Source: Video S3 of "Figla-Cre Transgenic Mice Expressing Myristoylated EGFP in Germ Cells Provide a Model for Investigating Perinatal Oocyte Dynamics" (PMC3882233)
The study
The authors made mice in which the promoter of Figla, a germ-cell transcription factor gene, drives EGFP and Cre. Crossed to mTomato/mEGFP reporter mice, this labels germ cells green (EGFP in the cytoplasm and, more brightly, at the membrane), while somatic cells keep red membrane Tomato. They culture newborn ovaries and follow the oocytes live.

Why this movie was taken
It is captioned as the first day of culture of a newborn ovary lacking FIGLA, for comparison with normal ovaries. Single panel, whole ovary, confocal Z projection (9-11 planes, 10 µm apart, 20X objective). The printed clock runs from 0 to 680 min over 69 frames, about 10 min apart. Scale bar 50 µm. A white square marks a region that this caption does not explain; the normal-ovary movies' captions do mention a square, and the text cites Video S3 while discussing reporter ovaries without naming the null, so the genotype is not fully certain.

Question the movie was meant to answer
How do the green germ cells and red somatic cells behave during the first day in culture, and what becomes of the oocytes, inside the ovary and at its surface?

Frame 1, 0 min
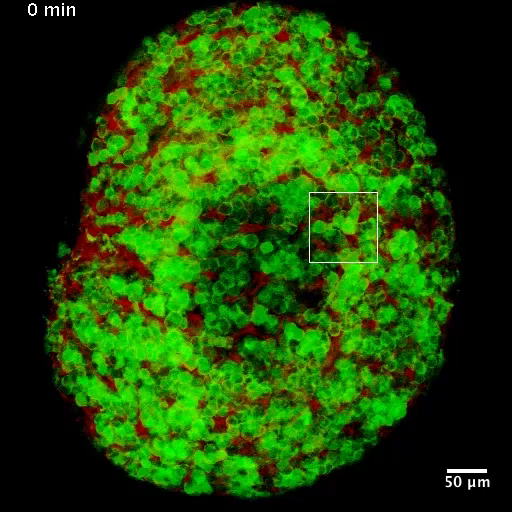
The newborn mouse ovary is packed with oocytes arrested in meiotic prophase, held in clusters (cysts or nests) among pregranulosa and stromal cells. Around birth, these nests normally break down: many oocytes die, and survivors become singly enclosed by flat pregranulosa cells as primordial follicles, the female's lifetime reserve. FIGLA, made by the oocytes, is required for this enclosure. From other work, ovaries lacking it form no primordial follicles and lose their oocytes within days of birth. The culture tests how oocytes and somatic cells behave in the first day, although whether this ovary is truly null is uncertain.

At the start the germ cells are abundant and mostly intact. Round, EGFP-positive oocytes, roughly 15–20 µm across, crowd the organ right up to its margin, many pressed together as nests would be. Their rims show that Cre has switched on membrane EGFP; mixed rim signal could be leftover Tomato or overlying somatic membrane. Tomato-bearing somatic cells form strands and islands between clusters, thickest at an indentation that is probably the hilum. Because depth is projected, neither single enclosure nor true surface position can be judged. The dimmer central oocytes probably reflect depth or reporter level rather than loss.

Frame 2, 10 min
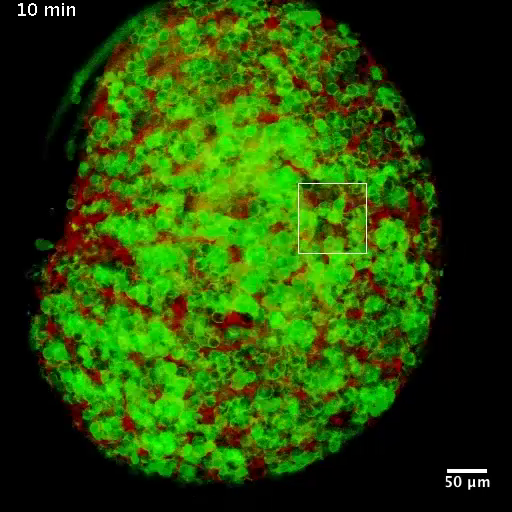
The ovary is most likely settling in its culture well, with little cellular change yet. The oocyte clusters beside the marked square and at the far margin keep their shapes and neighbours while the whole organ shifts by roughly 15–20 µm, so this is bulk movement rather than oocytes migrating through somatic tissue. The square moves with the tissue, so it probably follows a chosen region.

The centre, where oocytes looked dim, now projects bright EGFP. Ten minutes is too short for so many cells to make and mature that much new EGFP, so different depths have probably entered the imaged planes. This favours depth over low reporter level as the cause of the earlier dimness, and means no oocytes can be counted as gained or lost there.

A faint EGFP arc with a few round cells now lies outside the margin away from the hilum. It is probably a loose tissue edge or a plane displaced as the ovary moved, and does not show oocytes leaving.

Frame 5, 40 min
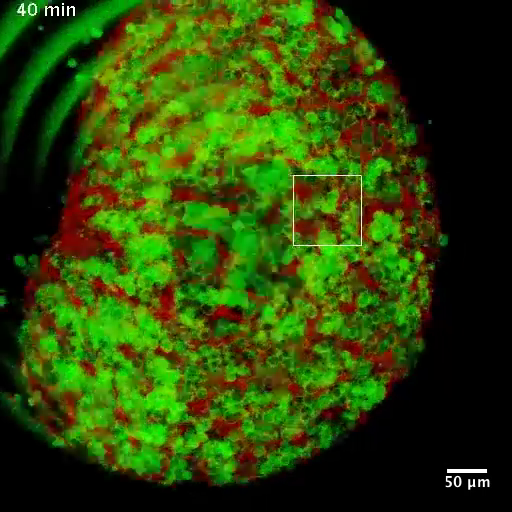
The ovary is still settling, with no clear wave of oocyte death. EGFP fades across one continuous central patch, mostly in the last 20 minutes, while Tomato-bearing somatic strands there keep their arrangement and oocyte clusters around it stay bright. Dying oocytes would more likely shrink or fragment one by one, and Tomato dims in the same patch, so the centre of the domed organ has probably shifted relative to the imaged planes. This reverses the earlier central brightening and supports depth as its cause, though some hidden loss cannot be excluded. The lobe below the hilum seems to bulge outward, but the oocyte clusters and strands inside the organ keep their spacing to within about 1%, and the bulge is a blurred, banded fringe. New light at the flank is therefore likelier than spreading tissue.

The arc outside the ovary has become several nested arcs, so it is more likely one sloping surface, perhaps medium or support, cut by successive planes than the loose tissue edge I suggested. Round EGFP-positive cells near the hilum drift farther outward, and another now sits just beyond the opposite margin. These may be loose or surface oocytes, but no exit from the tissue is visible.

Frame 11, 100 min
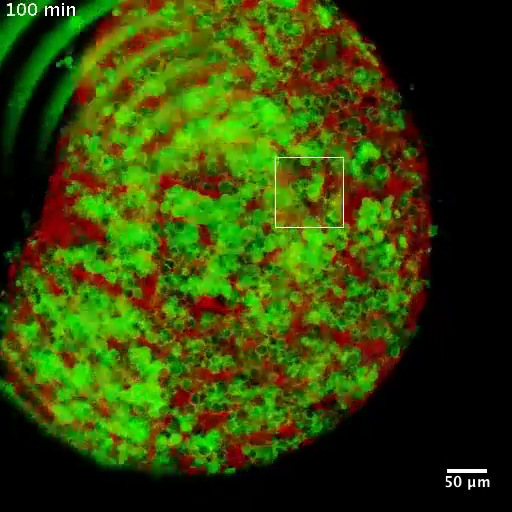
The ovary begins to spread gently while its oocytes survive. Over the hour the whole organ slides about 30 µm, but the margin opposite the hilum moves less than the tissue beside the marked square. Oocyte clusters and somatic strands across the organ also move apart by about 3% along both axes, which is real stretching of the tissue in view. Flattening is a reasonable explanation, probably as somatic cells adhere and the dome sags; mild swelling would look similar.

Tomato-bearing somatic cells now form a more continuous border at the far margin, where oocytes were more exposed. These could be surface cells spreading outward, or simply a different depth.

Central oocyte clusters brighten again, from about 80 min, with familiar outlines between the same somatic strands, so the earlier dimming was not their loss.

The round cell beyond the far margin travels with the ovary, so it is probably attached; the small clump on the hilum side shifts back and forth, as loose cells would. The arcs stay put as tissue slides beneath them, so they are not ovarian, and brightness beneath them cannot be read as oocyte EGFP.

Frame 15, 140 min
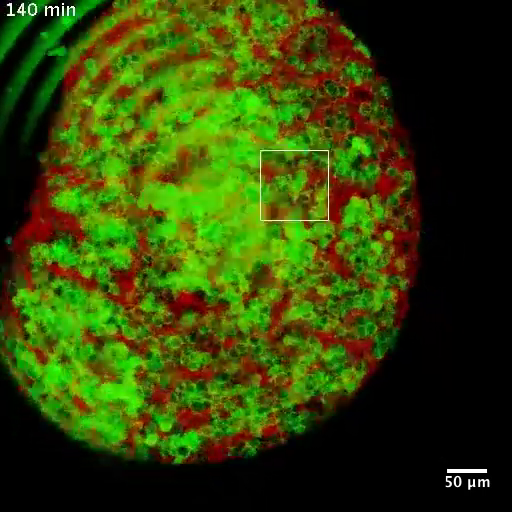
The ovary keeps spreading while its oocytes mostly persist. Oocyte clusters and the surrounding Tomato-bearing strands drift together toward the hilum side, fastest at about 110–130 min, but not equally: clusters near the far margin travel roughly 15 µm and those in the lobe below the hilum roughly 35 µm. Neighbouring patches change speed smoothly, so the tissue is being stretched, by another 2–4%, rather than oocytes streaming through it. The lobe's rim now runs out of view and the lower margin moves inward with the drift, so the outline alone would not have shown this.

In the centre, EGFP merges by 140 min into a smooth patch that covers somatic strands and single-cell outlines visible at 100 min. Nests fusing or a surge in reporter would not erase somatic cells this fast; light from another depth as the dome shifts is likelier.

The round cell outside the far margin is lost from view after 120 min. I called it probably attached, but that hold may have been weak: it may have detached or left the imaged planes, and its death is not shown.

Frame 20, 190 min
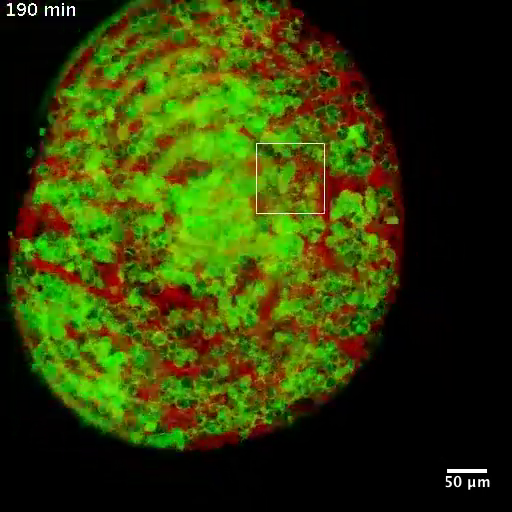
The ovary's tissue is still spreading even as its visible outline shrinks, and no wave of oocyte loss appears. The lobe below the hilum draws back into view, its rim retreating by roughly 40–60 µm at its lower flank, while the opposite margin drifts inward and the hilar indentation nearly disappears. Yet clusters and somatic strands inside move apart by a further 3%. Contraction would have drawn them together, so the organ is not becoming more compact. The sloping flank is probably leaving the imaged planes, and my idea of flattening still holds.

At the hilum, two round EGFP-positive cells come to lie just outside the margin, one by 160 min and another, with a dark centre that is probably its nucleus, clear of it by 190 min. The second travels about as fast as the tissue beside it while the visible edge lags, so a margin withdrawing in depth explains it better than an oocyte being pushed out. The first is lost from view by 190 min; it may be a loose cell.

Oocyte clusters beside the square keep their neighbours, so most interior oocytes are still held in place.

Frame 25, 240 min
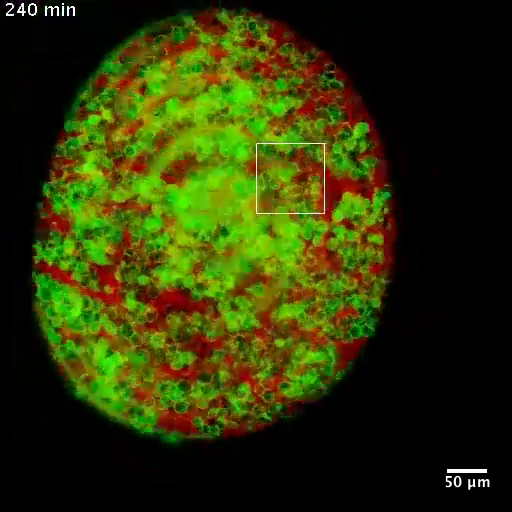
The oocytes inside the ovary are now nearly holding still while its edge continues to recede. The forked Tomato-bearing strand on the hilum side and the oocyte clusters near the square barely move, so the earlier drift has largely stopped, and the stretching of the tissue slows to about 1%. The rim, however, draws in by roughly 25–30 µm on the hilum side and less on the opposite side, until the strand's outer end lies almost at the margin. Had the whole tissue contracted, its contents should have been pulled inward too; instead they still move very slightly apart. More likely the sloping flank is leaving the imaged depth. Local tightening of surface cells remains possible.

The round cell that stood clear of the margin above the hilum at 190 min disappears by 200 min as that rim recedes. It may have floated off or left the imaged depth, so neither extrusion nor death is established. Interior oocytes remain round and clustered, with no wave of fragmentation.

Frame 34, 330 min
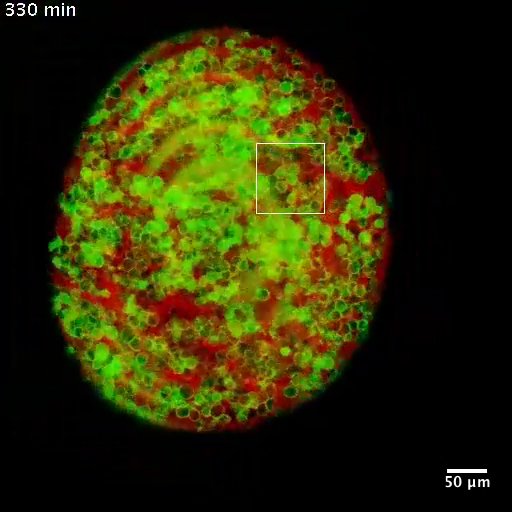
The oocytes are mostly persisting, and some are becoming easier to tell apart as individual round cells. In the cluster between the square and the far margin, an EGFP mass gradually resolves into separate cells with dark nuclei, and inside the square the compact bright cluster gives way to single rings with Tomato between them. This could be nests loosening, as oocytes lose contact or somatic processes push between them. Because outlines sharpen and Tomato strengthens across much of the organ, a better-focused depth is at least as likely, and single rings do not show that pregranulosa cells have enclosed them.

The smooth central patch keeps its form until about 270 min, then breaks up into round oocytes and Tomato-bearing somatic strands. That supports the earlier view that the nests there had not fused.

The rim draws in steadily, by roughly 20–30 µm on the hilum side, while the forked strand stays put and mainly loses its outer end. Beside the far margin, tissue creeps outward by about 8 µm as the edge there moves slightly in. Contents and edge approaching each other suit a spreading tissue whose flank is leaving the imaged depth. A few cells now sit at the exposed edge, but none is clearly seen to leave.

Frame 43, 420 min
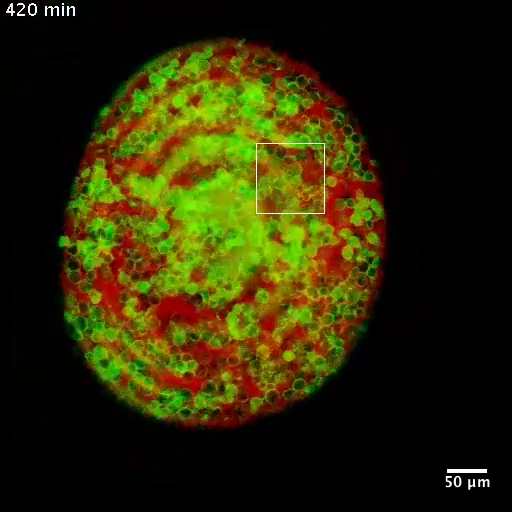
The oocytes continue to persist after seven hours, with most holding their places. A rosette-like cluster toward the lower pole and a single round oocyte above it, with its dark nucleus, keep their positions and shapes throughout. That argues against rapid, ovary-wide death, although slow or deep loss would be missed.

The rim recedes another 10–20 µm on the hilum side and about 15 µm at the upper pole, less elsewhere, while clusters inside hardly move, so the flank is still probably leaving the imaged depth. One bright oocyte protruding at the hilum-side edge moves in with the margin, so it is probably attached rather than being shed.

Beside the far margin, the oocyte cluster creeps a few micrometres farther outward, and the band of Tomato-bearing tissue between it and the square widens. Inside the square, Tomato also occupies more of the ground between rings. Somatic cells may be moving between loosening nests, though stretching tissue or changing depth could also separate the oocytes. At the centre, single-cell outlines merge again into smooth EGFP, mostly after 380 min, while somatic strands just above sharpen into curved bands. These probably trace successive planes through the dome rather than newly arranged tissue.

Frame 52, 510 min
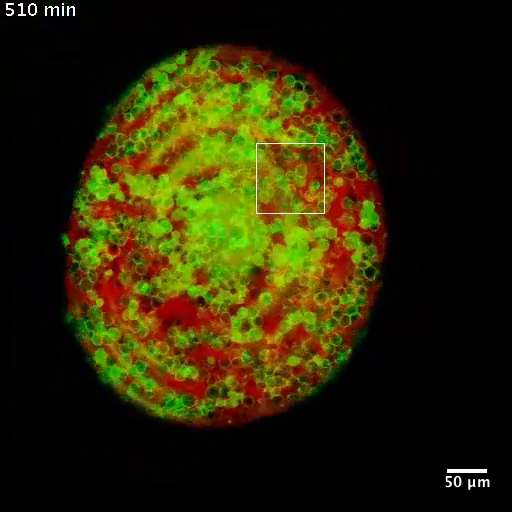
The oocytes remain a mostly stationary, surviving population, but those beside the far margin are being carried to the edge. There the oocyte cluster moves about 7 µm farther outward while the margin stays almost still. Its outermost cells fade as they reach the edge, leaving a compact, bright clump by 500 min, with broad Tomato-bearing tissue behind it. The missing cells have probably passed over the flank and out of the imaged depth; death cannot be excluded, but no fragmentation is seen there. The rosette toward the lower pole and the single oocyte above it shift only a few micrometres, which again argues against widespread death.

The protruding oocyte on the hilum side shrinks to a thin, fainter body while staying at the edge. It may be dying or sinking out of view, and it is not seen to detach.

The upper pole recedes by about 6 µm while the lower pole barely moves. The curved somatic bands gradually fade and break up as oocyte rings stand out on the upper flank, supporting shifting depth rather than new tissue architecture. Distinct rings still do not demonstrate follicle enclosure.

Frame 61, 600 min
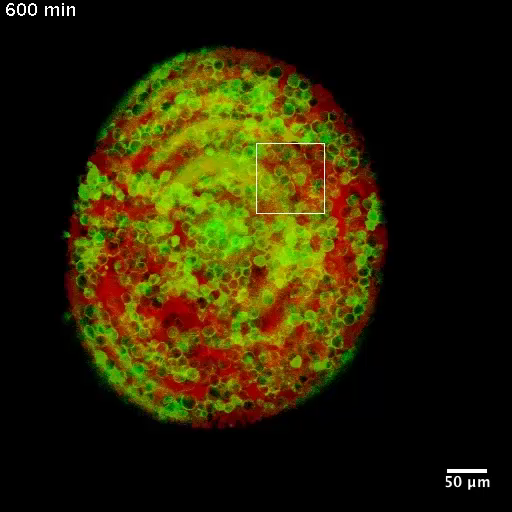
At least one surface oocyte probably dies in this interval, while the great majority stay intact and in place. The thin EGFP-positive cell protruding at the hilum-side edge breaks at 530–540 min into a crescent and a smaller, brighter compact body; the crescent fades by 560 min and only the compact body remains, flickering in and out of view. That sequence resembles fragmentation of a dying cell, although its identity as an oocyte rests on EGFP alone.

Just above it, a compact oocyte cluster shifts roughly 5–10 µm outward from 520 min until its cells form a lumpy part of the margin. The cluster at the far margin also creeps outward and shows fewer cells. Movement toward both edges suits continued slow spreading of the tissue, which carries oocytes to the rim and perhaps over it. None is seen to leave.

Inside, the single oocyte above the lower rosette stays in place. The rosette's outline weakens and its middle now shows more Tomato, from somatic tissue within or beneath it. The central EGFP mass resolves again into many round cells, most sharply after 580 min, when the picture also turns grainier, so a change in depth or imaging conditions is likelier than nests suddenly breaking down.

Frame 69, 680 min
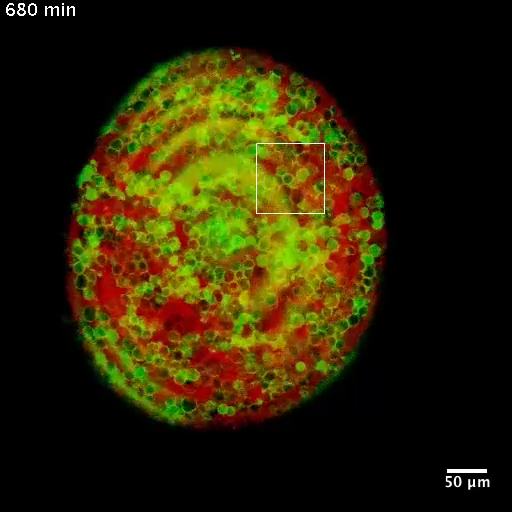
The ovary ends this recording still full of oocytes, so the first eleven hours bring at most local loss. Most rings and Tomato-bearing strands keep their places. Inside the square, three or four single rings now stand apart with Tomato-bearing tissue around them, where a tight EGFP-positive cluster lay at the start. This is what somatic cells entering a nest would look like, but changing depth has not been excluded.

Other changes are concentrated at the surface. At the far margin, the clump reaches the edge and now appears as a few separate, smooth, round EGFP-positive cells, so loss of all its cells is unlikely. The exposed hilum-side cluster moves slightly farther out and shows fewer distinct cells but stays attached, while the remnant of the broken cell below it is gone by about 640 min. At the upper pole, small irregular bright fragments appear faintly at 650 min and clearly from 660 min. They carry both EGFP and Tomato, so they could come from a dying oocyte or be debris held by a somatic cell; no intact cell is seen breaking up there.

In FIGLA-null ovaries germ cells are lost within days of birth (PMC1906760), so survival here cannot settle the genotype, nor can these rings prove follicle enclosure.

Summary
The newborn ovary holds prophase-arrested oocytes in nests among somatic cells. Normally nests break down, many oocytes die, and survivors become enclosed as primordial follicles. Oocyte-made FIGLA is required for that enclosure (PMC1906760). At 0 min, EGFP-positive oocytes crowd this ovary to its margin, with Tomato-bearing somatic strands between clusters. The whole organ drifts until about 160–190 min, and the oocytes move with their somatic neighbours. The tissue in view also spreads: tracked clusters and strands move apart by 8–10% between 40 and 190 min, then by another 5–8% by 680 min. Meanwhile the visible outline narrows from about 530 to 400 µm, mostly between 140 and 420 min. Contents moving out while the edge moves in means the organ is not contracting; its flank is probably leaving the imaged depth. Central EGFP repeatedly merges and resolves into cells, which also fits changing depth. No abrupt wave of death appears. By the end oocytes look sparser, with more somatic tissue between them, through spreading, nest loosening, depth or gradual loss.

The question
The movie answers partly. Germ cells mostly move with, or hold position within, the somatic framework, and many intact, round oocytes remain at 680 min. Beside the far margin, oocytes are carried about 30 µm outward between 240 and 680 min, and the outermost fade as they reach the edge. At the hilum, two round cells come to lie outside the margin at 160–190 min and are gone by 200 min; a retreating visible edge explains at least one of them better than extrusion. The best candidate for death is a protruding cell on the hilum side, which shrinks, breaks in two at 530–540 min and vanishes by about 640 min. Irregular fragments at the upper pole from 650 min are a second candidate. Projection and changing depth prevent counting, so slow loss remains possible. The movie cannot show whether FIGLA was absent. In the paper's normal ovary (Video S1) the tissue also spreads over the same hours, so spreading is no sign of the mutation; that ovary starts with far fewer visible oocytes, so the two are not a matched comparison.

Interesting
1. Oocytes often appear filled with EGFP at 0 min but more often as rims around dim interiors at 420–680 min. In one stationary patch on the hilum side, EGFP falls by about a third from 240 to 680 min while Tomato rises by about 40%. Figla promoter-driven cytoplasmic EGFP may fall while Cre-activated membrane EGFP persists. Confidence is low: bleaching alone would not raise Tomato, but a change in depth could shift both. Test: per-cell measurements in full stacks, with unimaged controls and Figla transcript staining.

2. In the marked square, a compact oocyte cluster gives way to single rings as the Tomato-dominant share of the square rises from 0.46 at 240 min to 0.78 at 680 min. The squares in the normal-ovary movies mark somatic invasion of an oocyte cyst, so the same may be happening here. The rise is ovary-wide, however (about 0.40 to 0.63), so depth or signal level may explain much of it. Test: three-dimensional tracking with a death reporter, then laminin and pregranulosa staining.

3. The tissue spreads while its outline shrinks. Flattening could carry surface oocytes over the rim, making them seem lost. The spreading is well supported, its cause uncertain; swelling is an alternative. Test: image the complete volume with fiducial beads, with and without a myosin inhibitor.

